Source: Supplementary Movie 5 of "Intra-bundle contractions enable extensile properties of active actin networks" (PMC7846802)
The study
The authors rebuild a minimal cell cortex from purified proteins, without cells. Actin is bundled and anchored to a fluid supported lipid bilayer by the membrane-tethered actin-binding protein VASP, and they test how the motor non-muscle myosin II (NMMII) affects network organisation and growth.

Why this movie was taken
It is a control for the role of actin turnover. In the main experiments NMMII is present while actin polymerizes; here the network was polymerized on the VASP bilayer for 30 min first, so that free monomers were depleted and growth had stopped, and NMMII was then added. Magenta is actin (rabbit muscle; usually a 10% Atto 488-labelled fraction); the myosin is not shown in a separate colour. Single panel, TIRF microscopy, which images only close to the bilayer. The printed clock runs from 65 to 1665, about 20 per frame, presumably in seconds (as in related movies). The scale bar's length is not stated for this movie.

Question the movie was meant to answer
What, if anything, happens to the arrangement of an already formed VASP-actin network after NMMII is added, when few free monomers remain?

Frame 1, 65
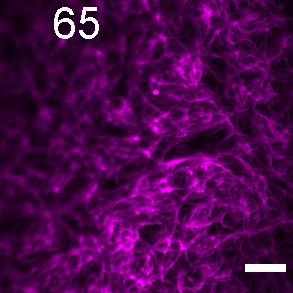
This is a minimal cortex without cells: VASP, tethered to a fluid lipid bilayer, holds actin against the membrane. From other work, VASP is a tetramer that can grip several filaments at once, bundling them, and can also speed elongation at barbed ends. Because the lipids flow, these anchors can slide, so they resist pulling mainly by drag and by crosslinking. NMMII assembles into short bipolar filaments whose heads use ATP to walk toward barbed ends, so it can slide, gather, buckle or break bundles. In the main experiments it acts while actin is still polymerizing; here growth was allowed to finish first, so the test is whether the motor can still rearrange a network with few monomers left to rebuild it.

At clock 65 the actin forms a dense, connected mesh of thin, curved bundles. Many bend into loops and swirls around small actin-poor gaps, and a few run together as longer, brighter cables, notably beside a large elongated gap. The bright patches are probably bundle overlaps; there are no clear asters or widespread compact clumps to suggest contraction. Myosin is unseen, so its binding cannot be judged. The mesh looks blurred on one side, probably from uneven focus, so sparser actin there should not be assumed.

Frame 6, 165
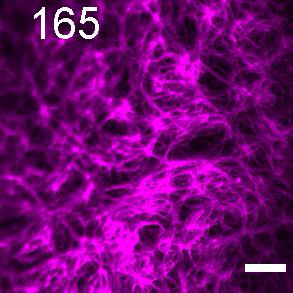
The mature network is rearranging, mostly by local gathering with little large-scale movement, so it is not locked in place by having stopped growing. A loop left of centre with an open middle closes into a compact node with bundles running out from it. Neighbouring bundles merge into denser patches below the large gap and beside the smaller one, whose upper edge becomes a bold arch. Meanwhile a long cable in the lower right fades, and dark spaces open among nearby bundles. The large gap persists, and the mesh remains connected.

NMMII is probably sliding and crosslinking filaments, while the sliding VASP anchors give way slowly, which would fit a gradual change without sudden collapse. Actin signal rises almost everywhere, and the blurred side sharpens. With few monomers left, bulk growth is an unlikely cause; myosin may be drawing actin down to the bilayer, but improving focus could contribute, so brightness alone does not prove contraction.

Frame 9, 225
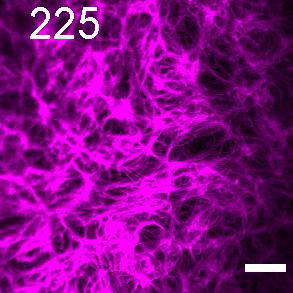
The network keeps tightening locally while its overall layout holds. To the left, the compact node thickens, and the bundles around neighbouring nodes join into bolder, star-like junctions linked by straighter cables. The bundles below the large gap draw into more parallel strands, and the small ring among them flattens. This fits NMMII sliding filaments together and tensing the links between junctions, with VASP crosslinks and membrane drag probably limiting how far they travel. The change builds steadily, with no sudden rupture.

The smaller gap's bold arch softens into a rounder rim with fine filaments across it, so local gathering can also relax or be remodelled.

Actin signal climbs strongly on the left but falls on the right, while the large gap and other landmarks barely move. That argues against actin being hauled across the field, and leftover growth is unlikely to explain such opposite trends. A changing distance between network and bilayer, or a tilt in focus, is more plausible, so the left-sided brightening probably overstates the actin gathered there.

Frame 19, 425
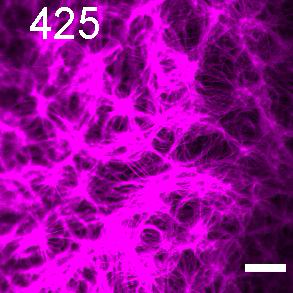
The network is now coarsening: actin draws into thick, merged nodes and cables while the spaces between them open, so contraction has moved beyond tightening single loops. Left of centre, the star-like junctions swell and fuse into a connected band. Beside them, the crowded bundles under the central band part into a wide actin-poor space crossed by fine strands, and similar thinly bridged spaces open toward the upper right. Paired gathering and clearing supports NMMII redistributing existing filaments better than leftover growth does. The straight strands are probably stretched between nodes, or simply exposed as neighbouring bundles leave.

Below the large gap, the strands pack together and absorb the small ring. The gap itself becomes shorter and rounder, with more filaments across it, and the smaller gap shrinks to a tight ring, so its earlier softening did not last. All this builds gradually without visible rupture, probably because VASP crosslinks and sliding anchors share the load. The thickest nodes saturate, so how much actin they hold cannot be judged.

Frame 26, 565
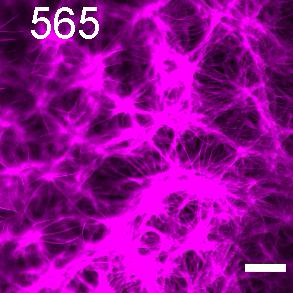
The network is now resolving into a few dense foci fed by straight filaments, while the spaces between them keep opening. Below the large gap, actin packs into a broad, dense arch, and the loose, curved filaments in the gap give way to spokes fanning from the arch's upper edge. This builds gradually, becoming clear around clock 505. It fits NMMII reeling filaments toward the dense actin and pulling slack ones taut, although the spokes' polarity and the motor's position are unseen.

The wide space beside the arch grows because its rims part: the actin band along its upper edge drifts toward the upper nodes, about twice as fast as in the previous interval, while the deep arch eases the other way. This is displacement of existing actin, so it supports contraction better than brightness does. Farther left, small meshes merge into larger, thinly bridged spaces. The small rings inside the dense region persist, so compaction is uneven.

Many cross-strands and the star-like junction beyond the wide space also fade, but the whole left side dims together as the right brightens and a long cable and radiating junction sharpen there. Shifting focus or network height probably drives this, so the fading cannot be read as weaker junctions losing their filaments.

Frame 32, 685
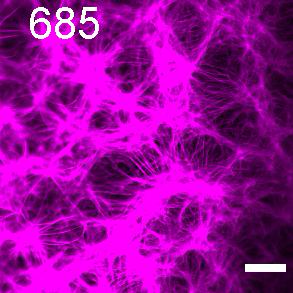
The network keeps contracting toward its dense regions, and the actin sheet above the wide space now moves faster than in any earlier interval. The band along that space's upper rim slides toward the upper nodes, while the deep arch eases away from them, so the space widens between two regions that each draw actin inward. The two dense regions do not close on each other, and the links between them must lengthen or slide. NMMII sliding filaments within each region would produce this, with VASP anchors giving way slowly in the fluid bilayer.

In the upper central band, actin closes over the small hole, and the neighbouring node to its left thickens toward it. Beside the dense arch, the spokes sharpen into straight, nearly parallel cables, and similar strands span the spaces on either side of the upper band. Tension between the parting regions probably aligns them, with VASP crosslinks helping to hold the links together.

The arch's right end thins, while the meshes beneath it persist. Left-side junctions regain signal as the right side dims, so focus or network height still colours what is seen there, and saturation exaggerates how far nodes have fused.

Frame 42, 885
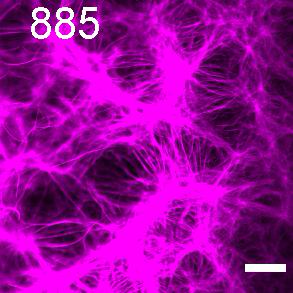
The network is coarsening further, as actin concentrates into two dense masses joined by taut filament arrays. The two upper nodes merge into a continuous V-shaped mass as the small openings between them close, and aligned strands now span the space between its arms. The original gap between this mass and the arch is now crossed by long, nearly parallel cables. This fits NMMII pulling filaments taut as loose actin joins the masses, with VASP crosslinks probably keeping the links intact.

The wide space beside the arch keeps extending as its upper rim moves on toward the V-shaped mass and its lower rim draws slowly the other way. Along the upper rim, crowded filaments gradually draw into a long, straight cable, clear by about clock 825. The space to its left, below the broad left junction, loses cross-strands and darkens. That junction then fades and blurs abruptly after 845 while filaments on the right brighten, so focus or network height probably exaggerates both its thinning and the emptying of the space beneath it.

The arch's right end is robust again, with spokes radiating from it, so its earlier thinning was not lasting loss.

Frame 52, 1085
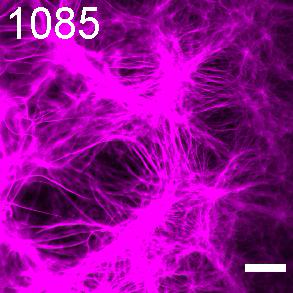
The network keeps consolidating around the same anchors, with actin drawn into fewer, thicker links. The fine cables joining the two dense masses draw together into bolder, nearly parallel bundles, and a continuous cable strengthens along the upper rim of the wide space beside them. That rim still moves toward the V-shaped mass, though more slowly than before, and the V fills in at its base, shortening the strand-filled space between its arms. This fits NMMII sliding existing filaments into shared bundles, with VASP probably helping to zip them together.

The arch becomes less even: from about clock 985 its right half thins progressively, leaving a compact star-like node at the end while the mass on its left stays dense. Tension may be splitting the arch, but the right side is dimmer than at 925, so some thinning could be focus or network height.

In the space to the left, a bowed cable appears by 945 and persists. It emerges while signal on that side is still at its low, so returning brightness does not easily explain it. Its curve suggests slack or buckling, perhaps after losing an attachment, although a cable dropping locally into the TIRF layer would look the same.

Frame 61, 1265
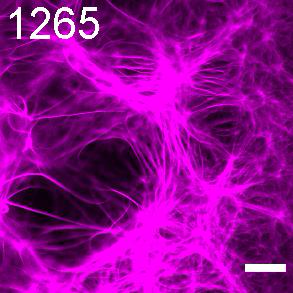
The network's large-scale parting is slowing as its dense masses settle into separate foci joined by long cables. The upper rim of the wide space moves at little more than half its previous speed. The cable array below the V-shaped mass is now clearly longer than the spokes it came from, because the dense mass at its lower end has condensed farther away. NMMII probably keeps these links tense while filaments slide within them.

The former arch now ends in two foci, the dense mass and the star-like node, with only a finer mesh between them. The star gathers thicker, shorter arms, and part of the cable array from the V-shaped mass converges on it. Signal on that side rises, which exaggerates its bulk and makes the connecting mesh look fuller.

In the space to the left, a thin cable strengthens into a straight line reaching a small junction beside the dense mass. It gains contrast while its surroundings dim, so it is probably recruiting filaments or being drawn flat against the bilayer. Another cable between a left-side node and the V-shaped mass stands out straight, whereas the bowed cable stays curved, consistent with slack. Most cross-strands in the wide space fade, and its rim cable fades after about clock 1205, but the whole left side is dimming, so they may have left the TIRF layer without being lost.

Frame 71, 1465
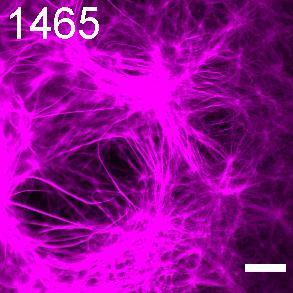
The network now changes mainly within its nodes and links, because the large spaces have stopped widening. The rim of the wide space, which had been moving toward the upper mass, is nearly still. NMMII tension may be balanced by the anchored cables, or the motor may be running short of ATP or slack filaments; the movie cannot tell which.

The upper V-shaped mass still condenses: it closes its last small openings and fills in between its arms, becoming one broad node by about clock 1405. This fits NMMII drawing existing actin inward, although saturation exaggerates how solid the node is. The cable array between the two dense masses remains continuous. Its branch toward the star-like node appears to stop short, with only fine filaments crossing between, and the star's left side and arms look thinner. The whole right side dims in this interval and no break is visible, so this is not good evidence that the link is detaching.

The wide space's rim cable returns with many cross-strands as left-side signal rises sharply between 1305 and 1365, so those filaments had probably only left the TIRF layer. A long, curved filament grows into view from the rim, clear by 1405. The bowed cable persists, still apparently slack.

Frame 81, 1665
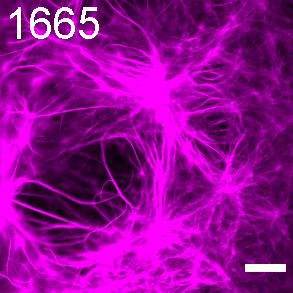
The network ends as a few radiating nodes joined by taut cables; fine rearrangement continues, but the large spaces barely change any more. Between the two dense masses, the cables draw into a tighter bundle, and actin at their lower end condenses into a sharper focus, consistent with NMMII gathering filaments that VASP keeps bundled.

The star-like node changes most in appearance: its two-armed shape becomes a rounder focus with filaments radiating all around, and the cable branch from the upper mass reaches it by about clock 1605-1625. Signal on that side rises steadily after about 1565, so some of these filaments were probably present already and have returned to the TIRF layer; how much is new gathering is uncertain.

In the wide space, the long curved filament thickens into a bold cable but stays bowed beside small curled strands, suggesting slack or buckling. From other work, myosin II can buckle, fragment and compact membrane-bound filaments (PMC3545444), but no breakage is visible here. The upper mass's left arm separates into strands, though left-side dimming and reduced saturation contribute.

Overall, the preformed network was extensively reorganised with few monomers left, so existing filaments probably suffice, although this movie has no myosin-free comparison.

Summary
VASP bundles actin and tethers it to a fluid bilayer, so its anchors can slide. NMMII probably pulls on this preformed network by sliding existing filaments. At clock 65 the actin is a dense mesh of thin, curved bundles. Loops close into compact nodes by 165, and star-like junctions appear by 225. By 425 actin is gathering into thick nodes as spaces open between them. Straight spokes fan from a dense arch by 565 and become nearly parallel cables by 685. Meanwhile the actin band above the widening space slides toward the upper nodes, fastest between about 565 and 885, as the deep arch draws the other way. The two regions each gather actin instead of closing on each other, and the cables between them roughly double in length by the end. The upper nodes merge into a V-shaped mass by 885. The arch then resolves into a dense mass and a star-like node, and the spaces almost stop widening after about 1265. The network coarsens gradually and stays largely connected. Opposite brightness swings on its two sides, and saturation, make brightness an unreliable measure of actin amount.

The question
The formed network does not stay fixed: NMMII addition is followed by contraction into radiating nodes and aligned cables, with large actin-poor spaces (pores) opening between them. Frames 65, 425 and 685 show the mesh giving way to nodes and spokes; 1265 and 1665 show the final pores and cables. Actin is displaced toward the dense regions, no outward swelling of the network is seen, and the field's overall signal levels off after about clock 345. Existing filaments are therefore probably redistributed, and continued net growth is not required. In the paper's related movies, a VASP network growing without NMMII keeps its loops largely in place as it brightens, whereas skeletal muscle myosin makes compact, separate, moving asters; the nodes here stay linked and travel little. The movie answers the question clearly for arrangement, but only partly for cause. Myosin is unseen, there is no matched myosin-free comparison or clear pre-addition baseline, and monomer depletion comes from the protocol. Residual turnover cannot be excluded.

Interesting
First, the spaces widen fastest in the middle of the movie and stall after about 1265 while nodes still condense. Tension may have become balanced by the cables, or ATP or slack may have run out. Confidence in the stall is high, in its cause low; adding fresh ATP, or cutting the cables by laser, would separate these.

Second, a cable in the left space stays bowed from 945 to 1665 beside a straight neighbour that gains contrast. It may be slack or buckled, meaning that load is shared unevenly. Confidence in the shape is high, in the cause low; laser-cutting both kinds of cable and comparing recoil would test it.

Third, signal repeatedly rises on one side while falling on the other, apparently lost filaments return by 1365, and the star-like node looks rounder as its side brightens. Contractile tension may lift the network off the bilayer, but focus drift or tilt is an equally good explanation. Confidence in lifting is low; confocal stacks with a labelled bilayer and a myosin-free control would separate them.

